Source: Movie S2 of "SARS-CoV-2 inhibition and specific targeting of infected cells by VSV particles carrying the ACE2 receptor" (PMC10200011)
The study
The authors make vesicular stomatitis virus (VSV) particles that lack their own glycoprotein G and carry a GFP gene, and coat them with ACE2, the human receptor bound by the SARS-CoV-2 Spike protein. They test what these particles do to SARS-CoV-2 and to cells with or without Spike, in culture and in hamsters.

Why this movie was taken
It is one of two live-cell examples of the particles added to a mixed culture of human HEK293T cells, some wild type and some expressing SARS-CoV-2 Spike. Red reports Spike expression; green is GFP made from the viral genome and reports VSV infection. The grey image appears to be transmitted light showing all cells. Single panel. The legend says images were taken every 30 min over 10 h; the file has 17 frames, which at that interval would span about 8 h, so the exact span is unsure. No clock is printed. Scale bar 20 µm.

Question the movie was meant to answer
Which cells in the mixed culture, if any, become GFP-positive after the particles are added, when, and what do the cells look like over time?

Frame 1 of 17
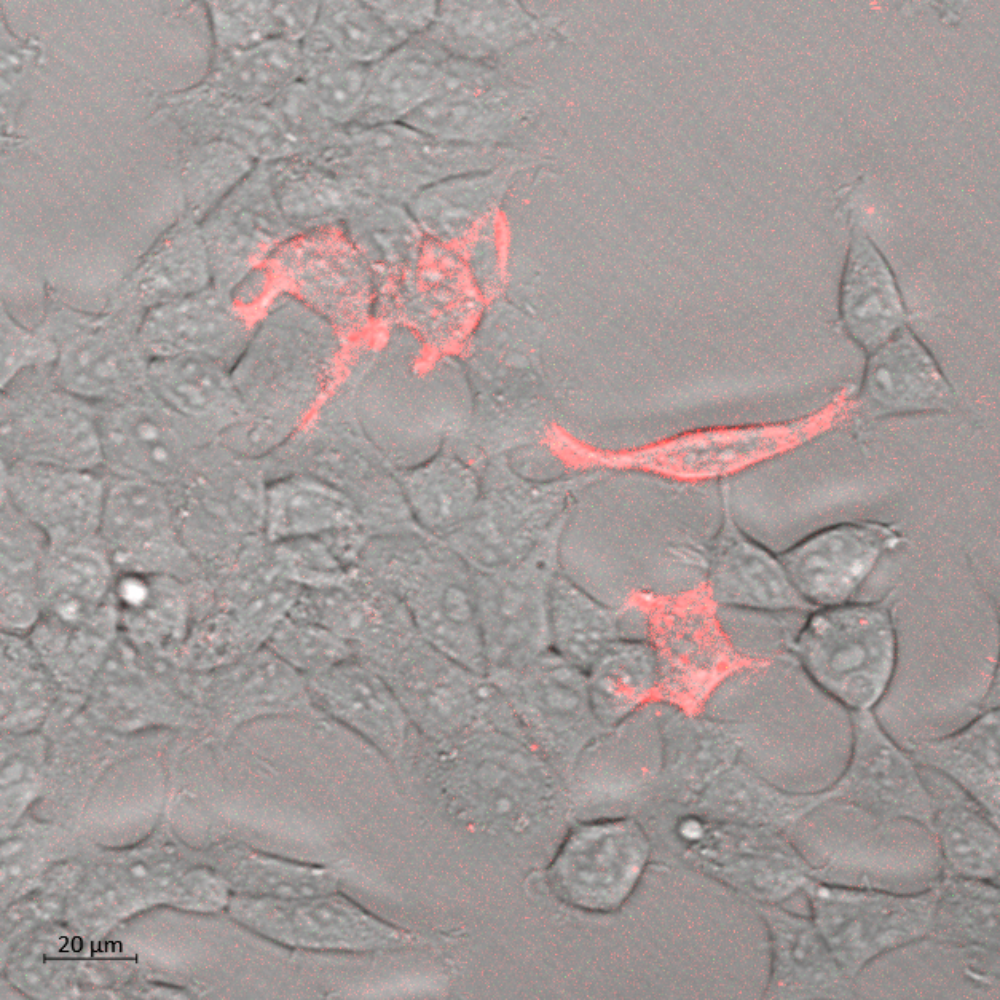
This culture turns the usual direction of coronavirus entry around: ACE2 sits on the virus particle, and Spike, the protein that binds ACE2 and drives membrane fusion, sits on some of the HEK293T cells. VSV without its glycoprotein G has no entry protein of its own, so a particle should enter efficiently only where Spike on a cell grips its ACE2 and merges the two membranes, either at the surface or after uptake. The viral polymerase would then copy the negative-strand RNA genome into mRNAs in the cytoplasm, including the one for GFP. GFP therefore reports genome delivery and expression, not binding, and in VSV infections it typically takes a few hours to appear. Wild-type neighbours in the same medium are the built-in test of specificity.

At the start, no cell shows convincing GFP, as expected before viral expression. Only a few cells carry the Spike signal: a small group within the cell sheet, a spindle-shaped cell stretched along its open edge, and a branched cell further along. Their signal is strong at the margins and processes, consistent with Spike at or near the plasma membrane. Spike-positive and negative cells alike are mostly spread and attached, and many show clear nuclei and nucleoli, so there is no widespread damage yet.

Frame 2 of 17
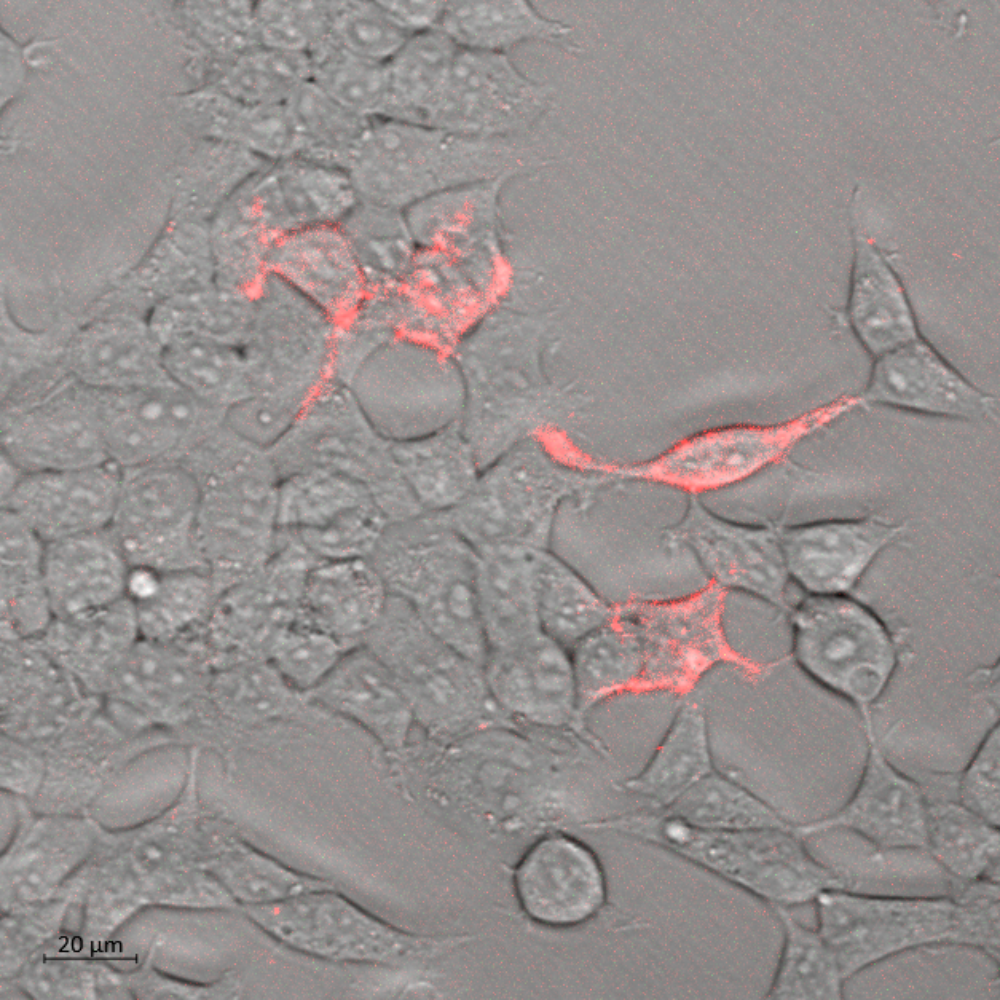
The culture still seems to be in the silent stage before viral gene expression: no cell, with or without Spike, shows GFP above background. If particles have already bound or fused, the incoming genomes would still have to be transcribed and GFP made and folded, so this does not yet tell us whether entry has happened.

Meanwhile, the cells keep remodelling their shape. The Spike-positive spindle cell gathers its cytoplasm into a thicker body, and the process toward the sheet thins behind a swollen tip that stays attached, as actomyosin contraction would do. Spike signal falls in every Spike-positive cell and in the background haze together, probably through bleaching or loss of label rather than any infection. Edges and contacts stand out more mainly because the overall signal is no longer saturated, so I would not read this as Spike moving there. Wild-type cells also shift, and an isolated one rounds up, perhaps for division or through loosened adhesion. Such movement is ordinary for HEK293T cells, so I would not call it a viral effect. The Spike-positive cells have not visibly merged with their neighbours.

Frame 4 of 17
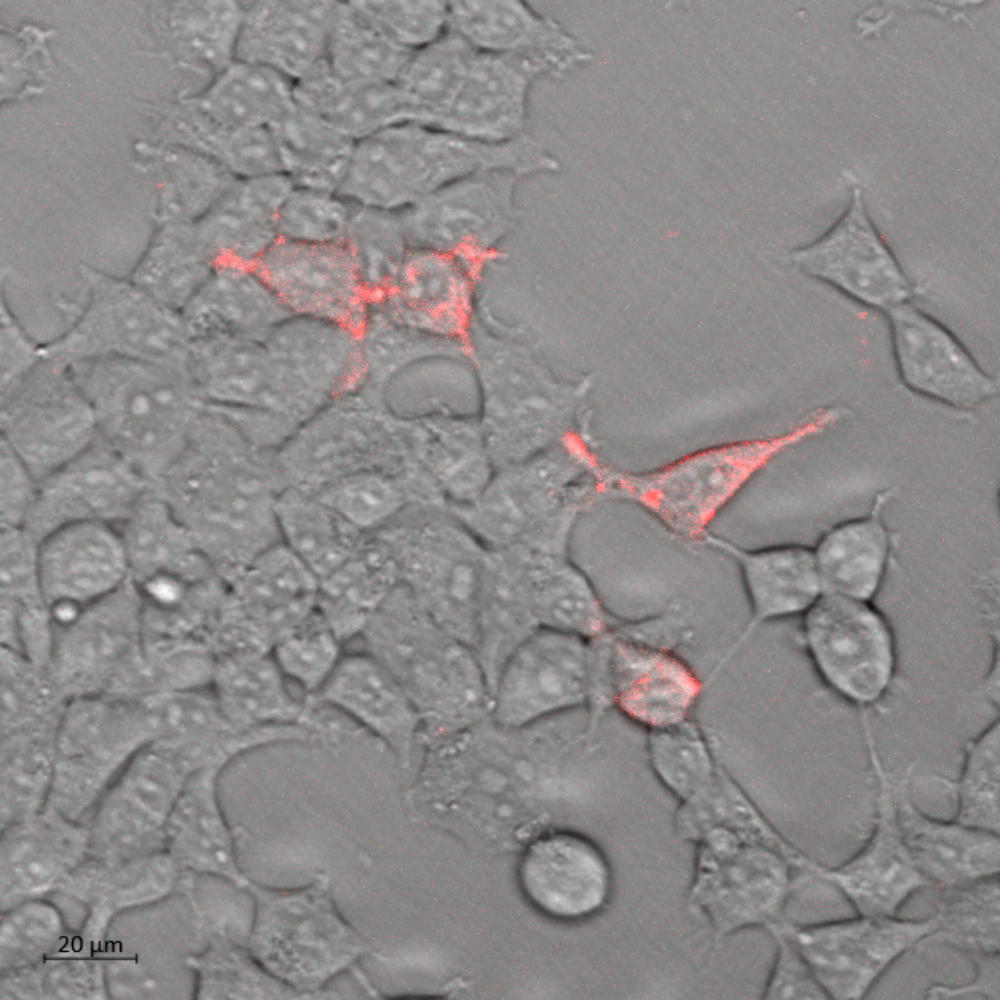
The infection reporter is still silent. No cell shows GFP above background about an hour after the previous frame, if images are 30 min apart, which fits the lag needed for VSV transcription and GFP synthesis and still cannot show whether entry has occurred.

The Spike-positive branched cell first pushes an arm toward its wild-type neighbours, then withdraws it and gathers into a compact, thicker body. It has probably released adhesions and contracted its actomyosin cortex, pulling Spike-bearing membrane inward. The spindle cell stretches again, then shortens into a triangle whose lower corner meets a thin process from a wild-type cell. The earlier thinning of its process was therefore reversible remodelling. In the sheet, one Spike-positive cell also draws in, with Spike now around its nucleus as well as at its margin.

Nearby wild-type cells compact too, so the contraction is not specific to Spike. The isolated round cell stays round without dividing. I see no fusion between cells.

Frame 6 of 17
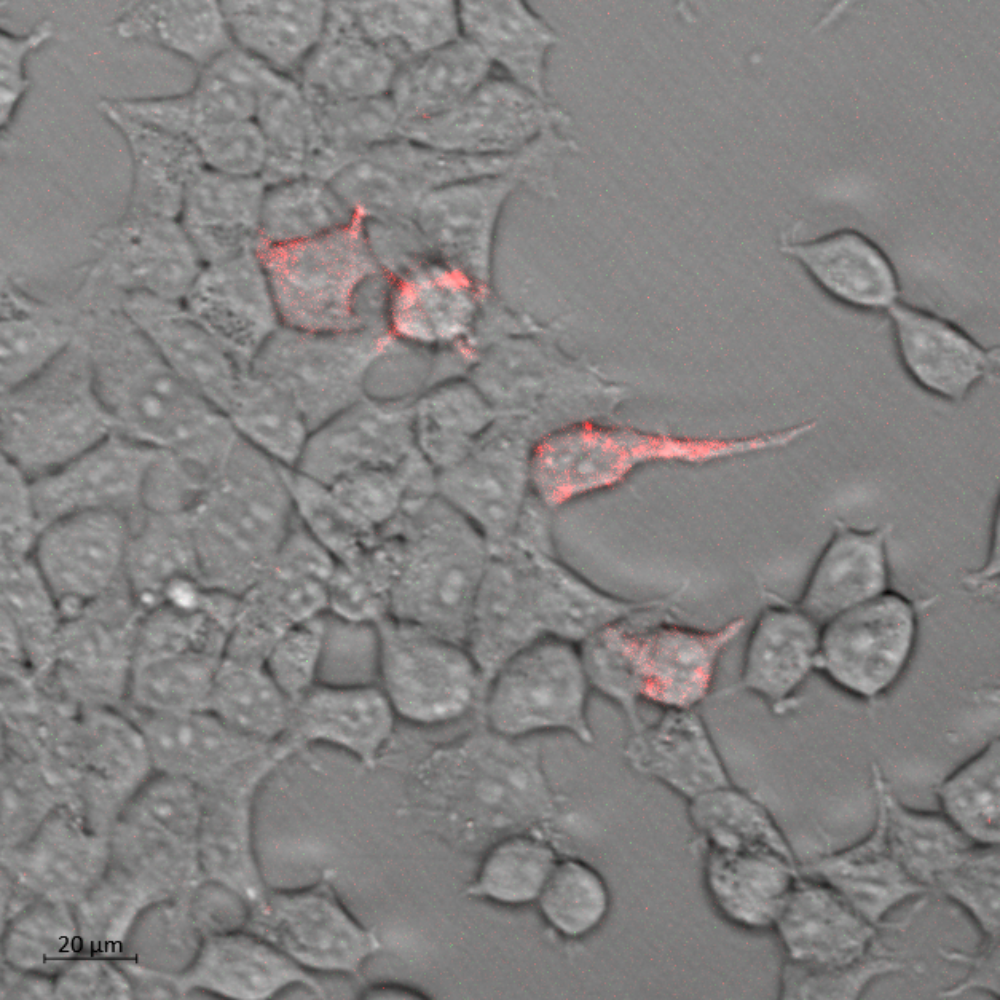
The culture is still healthy enough to divide while the infection reporter stays silent. The isolated wild-type cell splits into two equal round daughters, which then begin to flatten and put out short processes. Its earlier rounding was therefore mitotic, not detachment or damage.

No cell shows GFP above background, about 2.5 h into the recording if images are 30 min apart. That is still compatible with the lag before VSV gene expression becomes visible.

The Spike-positive spindle cell lets go of the wild-type process and moves its body and nucleus up against the sheet, trailing a long thin tail. Probably its front adhesions hold while the cortex pulls the body forward. In the sheet, one Spike-positive cell rounds up sharply, with Spike bright at its rim and along short tethers to its surroundings. Mitotic entry or an early response to the particles could each explain this; without GFP or a visible division, I cannot choose. It remains distinct from its Spike-positive neighbour, so I see no syncytium.

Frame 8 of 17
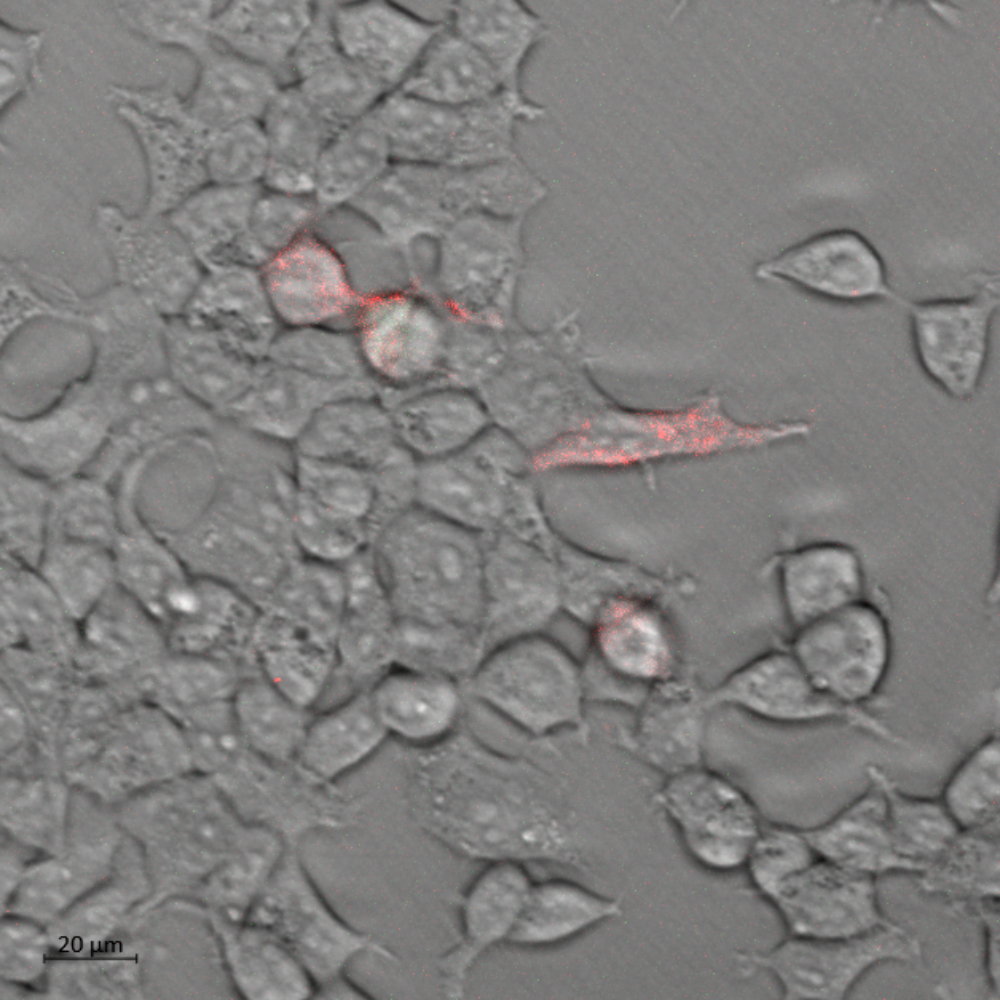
The first sign of viral gene expression appears in a Spike-positive cell, about 3.5 h into the recording if images are 30 min apart. The rounded cell in the sheet gains a faint GFP signal across its body, barely perceptible at first and then clearer. If this strengthens, an ACE2-bearing particle has delivered its genome and the viral polymerase is making GFP mRNA. No wild-type cell shows convincing GFP, including those touching this one.

The cell has stayed round without dividing, which together with GFP favours infection over mitosis as the cause of its rounding. In other VSV infections, the matrix protein blocks host gene expression and disturbs the cytoskeleton, and the cells round up; that may be starting here. Spike-rich strands remain where it drew back.

The branched cell also rounds abruptly, and the other Spike-positive cell in the sheet then compacts, both without clear GFP. The spindle cell instead stretches out again. Some wild-type cells are round too, while the recent daughters spread, so shape alone does not identify infection.

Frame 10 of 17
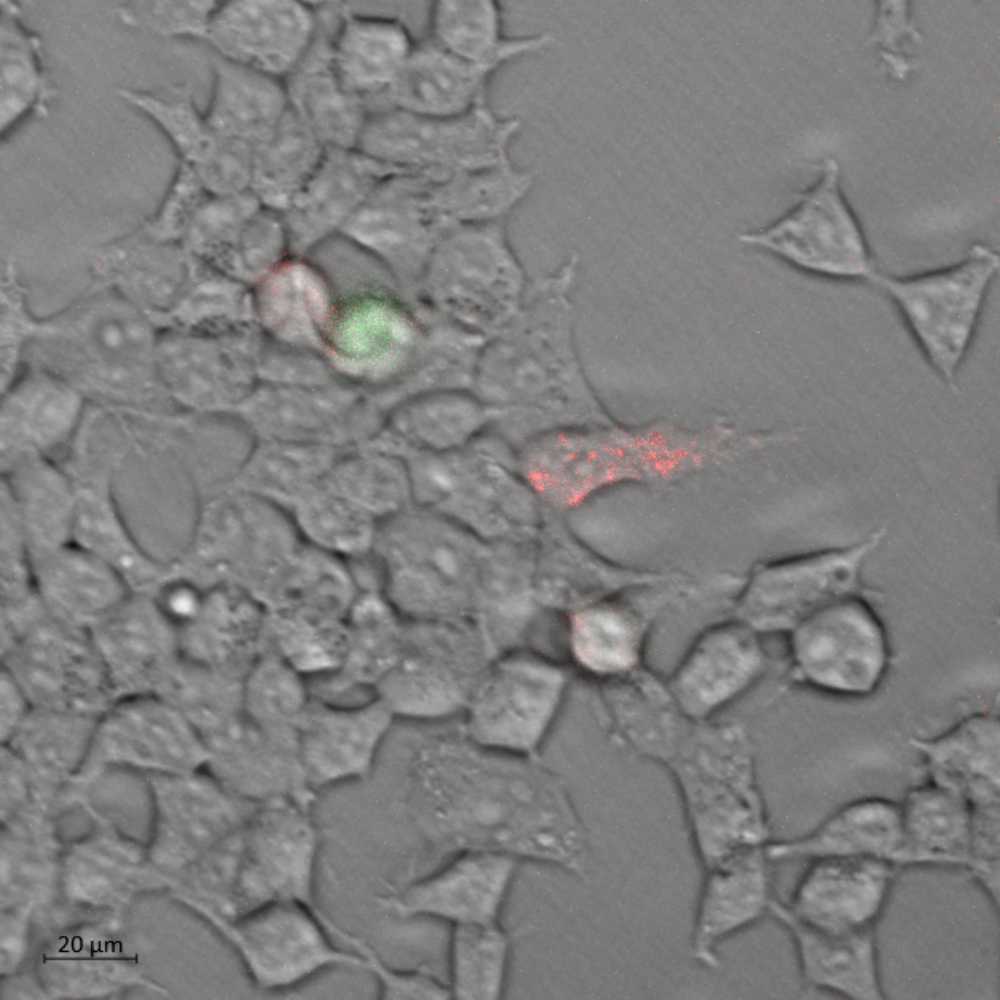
Viral gene expression is now established in the rounded Spike-positive cell in the sheet: its GFP climbs through both steps, most steeply in the last, about 4.5 h in if images are 30 min apart. This confirms the earlier faint signal as infection. Such a rise is expected once newly copied genomes also serve as templates for mRNA, although accumulation and maturation of GFP alone could contribute. Wild-type cells around it remain GFP-negative, as entry through Spike–ACE2 would predict.

The infected cell's Spike-rich strands largely disappear, probably retracted or broken, and Spike falls by more than half in the rounded Spike-positive cells while the spread spindle cell changes little. Two of those three cells have no clear GFP, so the loss need not be viral. All Spike-positive cells, the spindle cell included, had already been fading since the start, probably through bleaching or loss of label; the extra drop on rounding may come from membrane internalisation or tall cells leaving the focal plane. The infected cell's Spike-positive neighbour and the formerly branched cell stay compact, so their infection is unproven. Many wild-type cells remain spread, arguing against general toxicity.

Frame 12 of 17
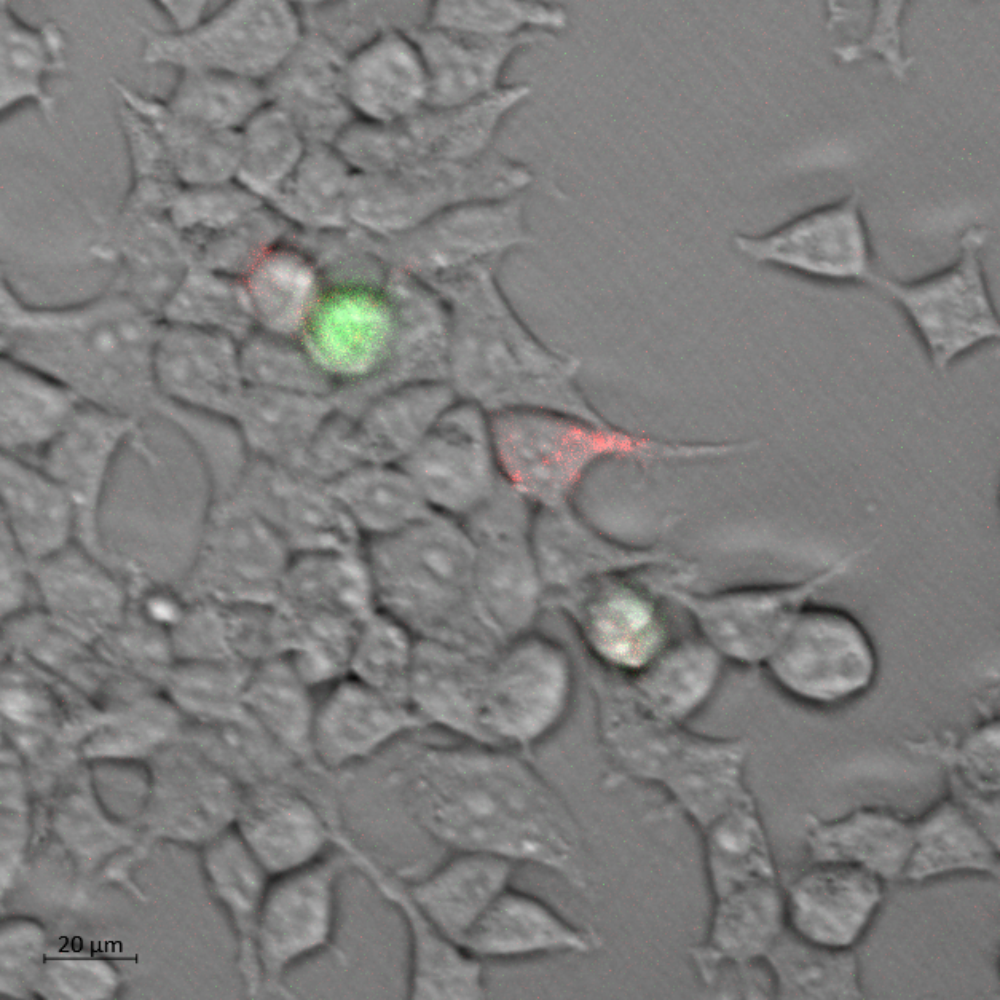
Viral gene expression now appears in a second Spike-positive cell, about 5.5 h in if images are 30 min apart. The formerly branched cell, still without clear GFP a frame ago, gains a faint signal and a lumpier interior, so its infection, unproven before, is now likely. It lies several cell widths from the first infected cell, with GFP-negative wild-type cells between them, which suggests separate entry events. The delay probably reflects later fusion or fewer incoming genomes.

In the first cell, GFP keeps rising and fills the rounded body, as continued viral transcription and translation would produce. Both cells rounded before GFP was obvious; early viral proteins may alter the cytoskeleton before enough GFP accumulates to be seen.

Spike alone does not yet predict GFP: the first cell's compact neighbour and the spindle cell remain without clear signal. The spindle cell withdraws its broad front into a thin process, gathering Spike at its base. Wild-type cells touching infected cells stay GFP-negative, and most look intact.

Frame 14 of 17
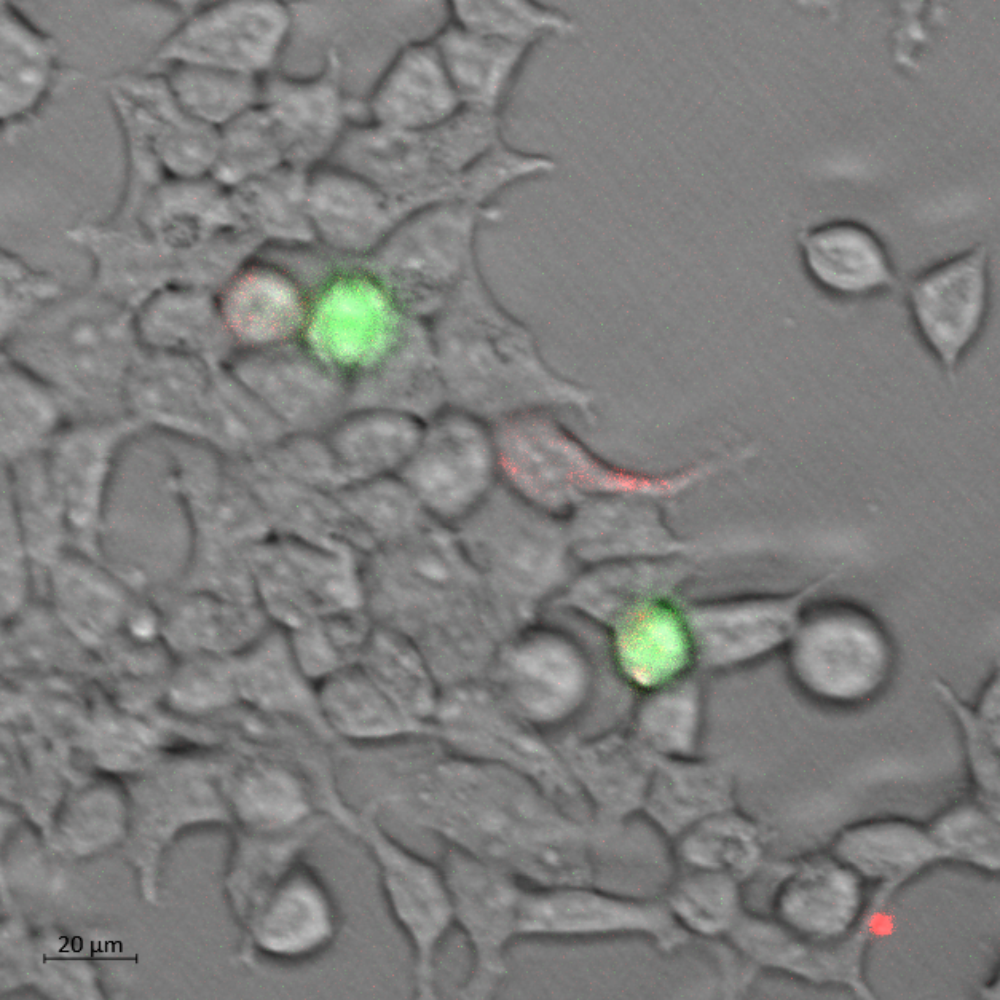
Viral gene expression now climbs steeply in the second infected cell, from faint GFP to a bright signal through most of its body in two frames, about 6.5 h in if images are 30 min apart. This confirms its infection. The rise follows a later start, so its delay probably lay in entry or early transcription, and new genome templates may now be boosting mRNA output. Its Spike signal also recovers, about doubling and gathering in bright patches, so the earlier dimming was partly reversible; a change in what lies in focus or clustering of remaining Spike fits better than steady loss. The first cell also brightens further, so its protein synthesis is probably still running. Both cells stay round and enclosed, with no visible lysis or fusion with neighbours.

The first cell's Spike-positive neighbour rounds more fully, and its Spike spreads from a cap on one side to a weaker signal around the rim. It now carries weak GFP, well above the glow around the bright cell beside it, so a third infection is probably beginning, though transfer from that cell cannot be excluded. The spindle cell narrows and draws Spike into its tail, GFP-negative; it may have escaped entry or still be in the lag.

Wild-type cells, even those touching the second infected cell, remain GFP-negative. Several are round, including one beside that cell, so rounding alone still does not mark infection.

